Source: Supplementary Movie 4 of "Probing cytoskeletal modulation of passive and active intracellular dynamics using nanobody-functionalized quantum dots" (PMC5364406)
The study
The authors put quantum dots into living COS-7 cells (a mammalian cell line), some attached to GFP-tagged kinesin motor proteins, and track them to ask how the cytoskeleton affects motion inside the cell.

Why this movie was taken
After tracking quantum dots carried by different kinesins, the authors imaged the microtubules directly together with the motors. No quantum dots are described in this movie. Red is fluorescent tubulin (overexpressed, TagRFP-tagged according to the figure legend), marking microtubules; green is a GFP-tagged kinesin, so overlap looks yellow. There are two panels, from cells expressing different motors: left, KIF5B (kinesin-1); right, KIF21B (kinesin-4). The panel labels add "MD", which the paper text does not spell out. No drug treatment is mentioned. One frame per second, 100 ms exposure; the printed clock runs from 0 to 59 s. Playback is 20x sped up. Scale bar 2 µm.

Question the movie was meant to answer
Which microtubules does each kinesin label, and how do the shapes and positions of those microtubules behave over one minute?

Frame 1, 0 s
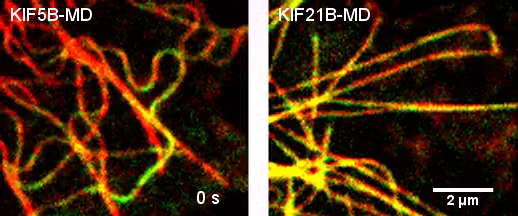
Microtubules, hollow tubulin polymers, are the tracks here, and kinesins are ATP-driven motors that step along them, usually toward the plus end. "MD" probably means motor domain, the usage in another KIF21B study in this cell line [PMC5383399]; if so, these constructs report which tracks the motor itself binds, without a full cargo-binding tail. In other studies, kinesin-1 prefers stable, acetylated microtubules [PMC5746200], and stable microtubules are characteristically curved [PMC9998657]. A truncated KIF21B motor walks along microtubules in COS-7 cells without gathering at their plus ends [PMC5383399]. The minute ahead tests whether the two motors mark mechanically different tracks.

In the KIF5B cell, the motor is already selective. It is enriched on a sinuous microtubule with micron-scale bends and on a sharply bent segment beside the thick bundle, while much of that bundle and many neighbouring loops carry far less motor for their tubulin. Thermal energy alone hardly bends so stiff a polymer this tightly, so these curves suggest forces from motors, actin flow or crosslinks, or growth against obstacles. Not every curved microtubule is KIF5B-rich, so curvature alone does not predict binding.

In the other cell, KIF21B coats most microtubules more evenly. Many run long and fairly straight from crowded crossings, though one long pair is joined by a sharp hairpin. One frame cannot show whether any of these shapes are moving or held.

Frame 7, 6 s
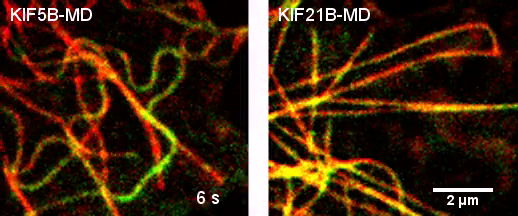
The KIF5B-rich microtubules are holding their bends while other microtubule ends in the same network grow and shrink. Over 6 s the sinuous microtubule and the sharply bent segment keep nearly the same curves and their KIF5B. A bend this persistent is probably held by crosslinks or anchors, since a free, stiff polymer should spring straight quickly. By contrast, strands at the upper end of the tubulin-rich bundle separate into a clearer arch, and a KIF5B-poor strand beside it extends its free end by about 0.4 µm, as expected for tubulin addition. A faint microtubule that reached toward the bent segment loses about 1 µm of its far end, mostly in the last few seconds. It is dim in both markers but carries nearly as much KIF5B for its tubulin as the sinuous track. That pace fits depolymerization after catastrophe, the switch from growth to shrinkage, although the end could have left the focal plane.

In the KIF21B cell, the long tracks and hairpin persist, but one slanted microtubule straightens as its free tip recedes by roughly half a micron. A curved one near the dense crossing bows slightly outward, which suggests compression or sideways pushing. KIF21B still coats both.

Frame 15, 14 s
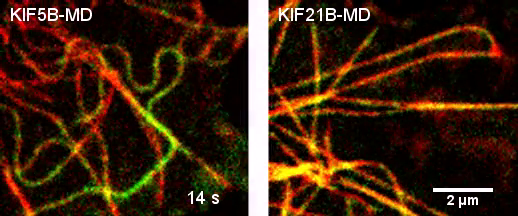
Microtubule ends are turning over while the most strongly decorated KIF5B tracks persist. The faint microtubule keeps shrinking: its end retreats about 1 µm between 6 and 9 s, near 0.3 µm/s, and its remnant is gone by about 13 s. This sustained retreat along its own path strengthens the depolymerization reading over loss of focus. Because it carried KIF5B along its length, the motor's presence did not protect it. Meanwhile the KIF5B-poor strand beside the bundle extends its free end by another 0.5 µm, at the same slow pace as before, as expected for tubulin addition, though sliding could do this too.

KIF5B's sharp corner and sinuous loops still hold, but below the corner the motor-rich segment relaxes from a wavy hook into a smooth arc, mostly by 10 s. Stored bending energy probably releases between fixed points, so these tracks are restrained rather than rigidly frozen.

In the KIF21B cell, the slanted microtubule extends again by roughly 0.3 µm, perhaps a rescue, and the bowed one near the crossing draws inward, so its earlier push was temporary. The hairpin persists. Its corner is now tubulin-rich and motor-poor, and has lost more KIF21B signal than the straight shafts, so bleaching alone does not explain the change.

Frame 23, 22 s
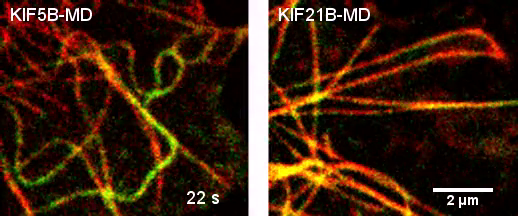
KIF5B's tracks are being pushed into tighter shapes, and carrying motor does not protect a microtubule from loss. Mostly between 17 and 21 s, the trough of the sinuous microtubule shifts toward the bundle until its limbs cross, turning an open bend into a nearly closed loop. Extra length is probably being driven in by motor-powered sliding or actin flow. KIF5B looks brighter where the limbs meet, perhaps only because strands overlap. The segment below the corner turns wavy again from about 16 s, so its earlier smoothing was temporary, as expected under fluctuating active forces.

Loss continues on lightly decorated tracks. A curved strand beside the bundle, carrying some KIF5B, retreats about 2 µm and is gone by about 21 s. A second strand loses about 1 µm from 17 to 21 s. Both rates, roughly 0.25–0.35 µm/s, fit depolymerization.

In the KIF21B cell, the hairpin sharpens as its corner advances about 0.3 µm, suggesting pulling or sliding, and the bowed microtubule flattens further. A coated stub above the dense crossing shortens by a few tenths of a micron by 16 s and then stalls, so KIF21B does not guarantee stability either.

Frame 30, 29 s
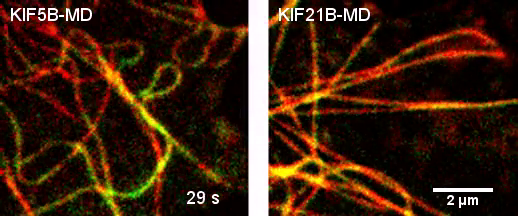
The sinuous KIF5B track is zipping onto the bundle. From 22 to 26 s the limb linking the nearly closed loop to the neighbouring arch folds down until it lies along the bundle. By 28–29 s that stretch can no longer be told apart from the bundle, and the arch bends back to meet the bundle farther up, as a hook. Crosslinkers or motors bridging parallel microtubules could zip strands together this way. KIF5B signal on this part of the bundle rises as the motor-rich stretch arrives. Meanwhile the loop shrinks, mostly from 23 to 26 s, into a teardrop enclosing about 0.3 µm² instead of 0.4 µm², with its neck held at the bundle; its missing length probably went into the zipped stretch.

Below the corner, the wavy segment relaxes again by about 25 s. By 29 s it forms one smooth arc and the corner itself has rounded, so that corner is not a fixed kink. The second shrinking strand keeps retreating until about 26 s.

In the KIF21B cell, the remaining stub above the dense crossing fades in place, so tilt or loss of focus is as likely as depolymerization. The hairpin's limbs come together partway along, and a gap within the dense crossing widens, so these straighter tracks also shift sideways.

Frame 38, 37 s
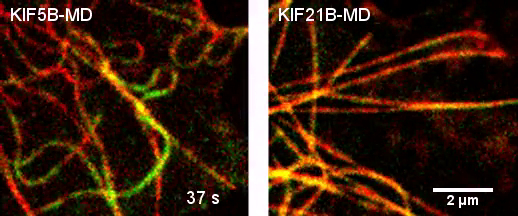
KIF5B's bent tracks settle: the arc spreads its bend evenly while the teardrop stays clamped at the bundle. By about 32 s the former corner has become part of one smooth curve, and it stays smooth. The loop shrinks only slightly, by roughly a tenth in area, and KIF5B-rich limbs remain pressed together at its neck, so motors or crosslinks probably still constrain it. The neighbouring hook loses and regains contact with the bundle between 30 and 34 s. At 37 s the loop's crown is missing while both limbs stay in place; in a single frame, tilt out of focus or weak signal is likelier than breakage. Nearby, a microtubule whose KIF5B-poor end met the bundle begins to shrink at about 35 s, its end retreating about 1 µm by 37 s, fast enough for catastrophe and depolymerization.

In the KIF21B cell, the slanted microtubule loses about 0.4 µm between 34 and 36 s, so its rescue was not lasting. The hairpin's limbs separate along their length, so their earlier approach was temporary. The upper limb's end backs about 0.6 µm away from the shared tip between 30 and 36 s while the lower stays put. The "hairpin" may therefore be two microtubules whose ends had converged, with one shortening, although a break at the bend would look similar.

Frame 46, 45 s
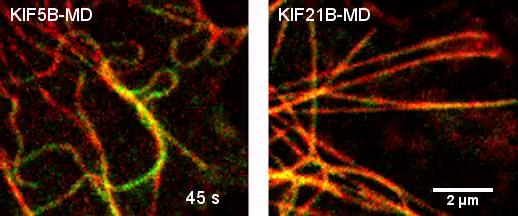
One depolymerizing microtubule now dominates the loss in the KIF5B cell. The end that left the bundle at about 35 s keeps running back along the same path, past two crossings and around the lower loop, by about 3 µm from 37 to 45 s, opening the loop. At a sustained 0.4 µm/s this is a single long catastrophe. Its far stretch carries far more KIF5B for its tubulin than the end that was lost first, so crossing into motor-rich lattice did not stop the shrinkage. A straight microtubule beyond the former corner also shortens, by about 1 µm from 39 s, more slowly.

The strongest KIF5B track survives but keeps relaxing: bundle and arc merge into one smooth J. Meanwhile, the strand meeting the arc's lower end buckles upward into a peak, mainly from 41 to 44 s, perhaps because length or compressive force is transferred into it. The teardrop's crown is visible again by 38–39 s, dims briefly at 41 s and returns, so its absence was defocus or weak signal, not breakage. The loop has become slightly smaller, and its neck is still held.

In the KIF21B cell, the slanted microtubule regrows by about 0.3 µm, suggesting another rescue. The long tracks barely move, and the hairpin's two ends still look separate.

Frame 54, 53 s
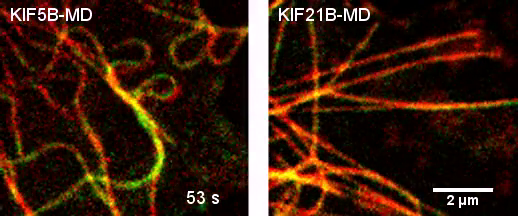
KIF5B's teardrop is loosening: after shrinking until about 47 s it reopens, its enclosed area growing from about 0.2 to 0.3 µm² by 51 s. Length is probably slipping back through the neck as motors or crosslinks there yield. From about 49 s the lower limb often ends just short of the bundle, and at 53 s it looks like a curled hook, but the upper limb stays attached. Partial release would explain this, though a faint or tilted limb could look the same. The strong J-shaped track keeps its curve and its motor, so the contacts holding these bends probably loosen one at a time. The straight microtubule beyond the former corner continues to shrink, losing roughly 1.4 µm and leaving a short stub. At near 0.2 µm/s, that steady retreat again fits depolymerization.

In the KIF21B cell, slanted microtubules that already cross the vertical one above the dense crossing draw together into a single straighter line by 52 s. Sideways sliding or zippering of neighbours could explain this. One converging end recedes by about 0.3 µm while its partner stays put, supporting two separate ends over an intact hairpin.

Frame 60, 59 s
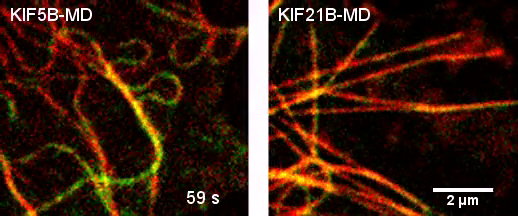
KIF5B's loop swells without coming free. The teardrop's lower limb reaches the bundle again by 54–55 s, while the loop widens from about 0.25 µm² to roughly 0.4 µm² at 59 s, near its size when it first closed. The neck is probably still held by motors or crosslinks that let length slide back through, so the earlier tightening was reversible. The bundle and J-shaped track also persist, but elsewhere loss continues. The stub beyond the former corner is gone by 57 s, and a microtubule at the network's far edge retreats about 1.2 µm, leaving a KIF5B-marked remnant. At near 0.2 µm/s, this again suggests depolymerization.

In the KIF21B cell, the receding converging end loses another 0.5 µm while its partner holds, further evidence that the two ends are separate. The slanted strands near the dense crossing stay in the straighter line they had already taken.

Over the minute, KIF5B selectively marks curved, repeatedly reshaped tracks, whereas KIF21B marks straighter ones more evenly. Both cells' networks turn over. With one cell each, motor preference cannot be separated from cell differences or motor-driven bending.

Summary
Microtubules are stiff tubulin tracks that grow, shrink and bend under forces in the cell. Kinesin motors bind along them. In the KIF5B cell, the motor is enriched on a subset of curved tracks from the start. These are reshaped repeatedly: a sinuous bend closes into a loop from 17 to 22 s, and the stretch beside it folds onto the bundle by 28 s while the loop shrinks to a teardrop. The loop then holds its neck at the bundle and reopens from 47 to 59 s to nearly its first size. A sharp corner rounds by 29 s and merges with the bundle into a smooth J by 45 s. This mix of persistence and reversible reshaping suggests active forces acting between temporary contacts. Other strands, some KIF5B-decorated, retreat at roughly 0.2–0.4 µm/s (for example 4–13 and 17–26 s), probably by depolymerization; one microtubule loses about 4 µm in a single run from 35 to 45 s. A motor-poor strand instead grows slowly, by about 1 µm in the first 15 s.

In the KIF21B cell, the motor coats most microtubules. The long tracks stay nearly straight and in place, while strands near the dense crossing shift sideways. One slanted microtubule alternates between shortening and regrowth, and one distal end recedes in two steps (30–36 and 51–59 s).

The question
Partly answered. KIF5B is enriched on selected, strongly curved microtubules while many neighbours carry little of it (0 and 14 s). Those tracks bend, loop and relax by a micron or more (14, 29, 45 and 59 s). KIF21B marks most visible microtubules, which are straighter and largely hold position, with small sideways shifts and some end shortening (same frames). Curvature does not predict KIF5B binding exactly, since motor-poor loops also occur, and KIF5B does not guarantee persistence, since a faint microtubule with nearly as much motor for its tubulin as the sinuous track shrinks away by 13 s. KIF5B on curved, mobile tracks fits other work, where stable microtubules are typically curved yet slide, bend and occasionally break or shrink [PMC9998657]. Tubulin alone carries no modification label, so these frames cannot identify stable or dynamic subsets. With one cell per motor, cell region, expression level and motor-driven bending remain possible causes of the difference; a truncated KIF21B motor, for instance, slows microtubule growth in COS-7 cells [PMC5383399].

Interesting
First, KIF5B's loop keeps its neck at or near the bundle for over 30 s while its enclosed area falls by about half and then recovers. Crosslinks or motors that let length slide through probably hold it (moderate confidence). Severing the loop by laser would test for stored tension, and a rigor KIF5B mutant would test the need for stepping.

Second, the bundle's upper part begins tubulin-rich and motor-poor, but its KIF5B signal nearly doubles from 12 to 40 s while its tubulin signal changes little. The rise coincides with the KIF5B-rich stretch of the sinuous track folding onto it, so a decorated microtubule probably joined the bundle, although motor could also have bound in place (moderate confidence). Bleaching does not explain it, since both markers fade by about a third across this cell. FRAP of KIF5B, or photoactivated tubulin on the sinuous track, would separate the two.

Third, the two long KIF21B-coated microtubules appear linked by a bent tip at 0 s, pass through a tubulin-rich, motor-poor corner at 14 s, then end separately from about 36 s. A curved end of one probably depolymerized after touching the other, though breakage of a single bent microtubule is possible (moderate confidence). KIF21B fades faster than tubulin in this cell, so only the extra loss at the corner counts as a motor change. Faster volumetric imaging with the plus-end marker EB3 would distinguish them.

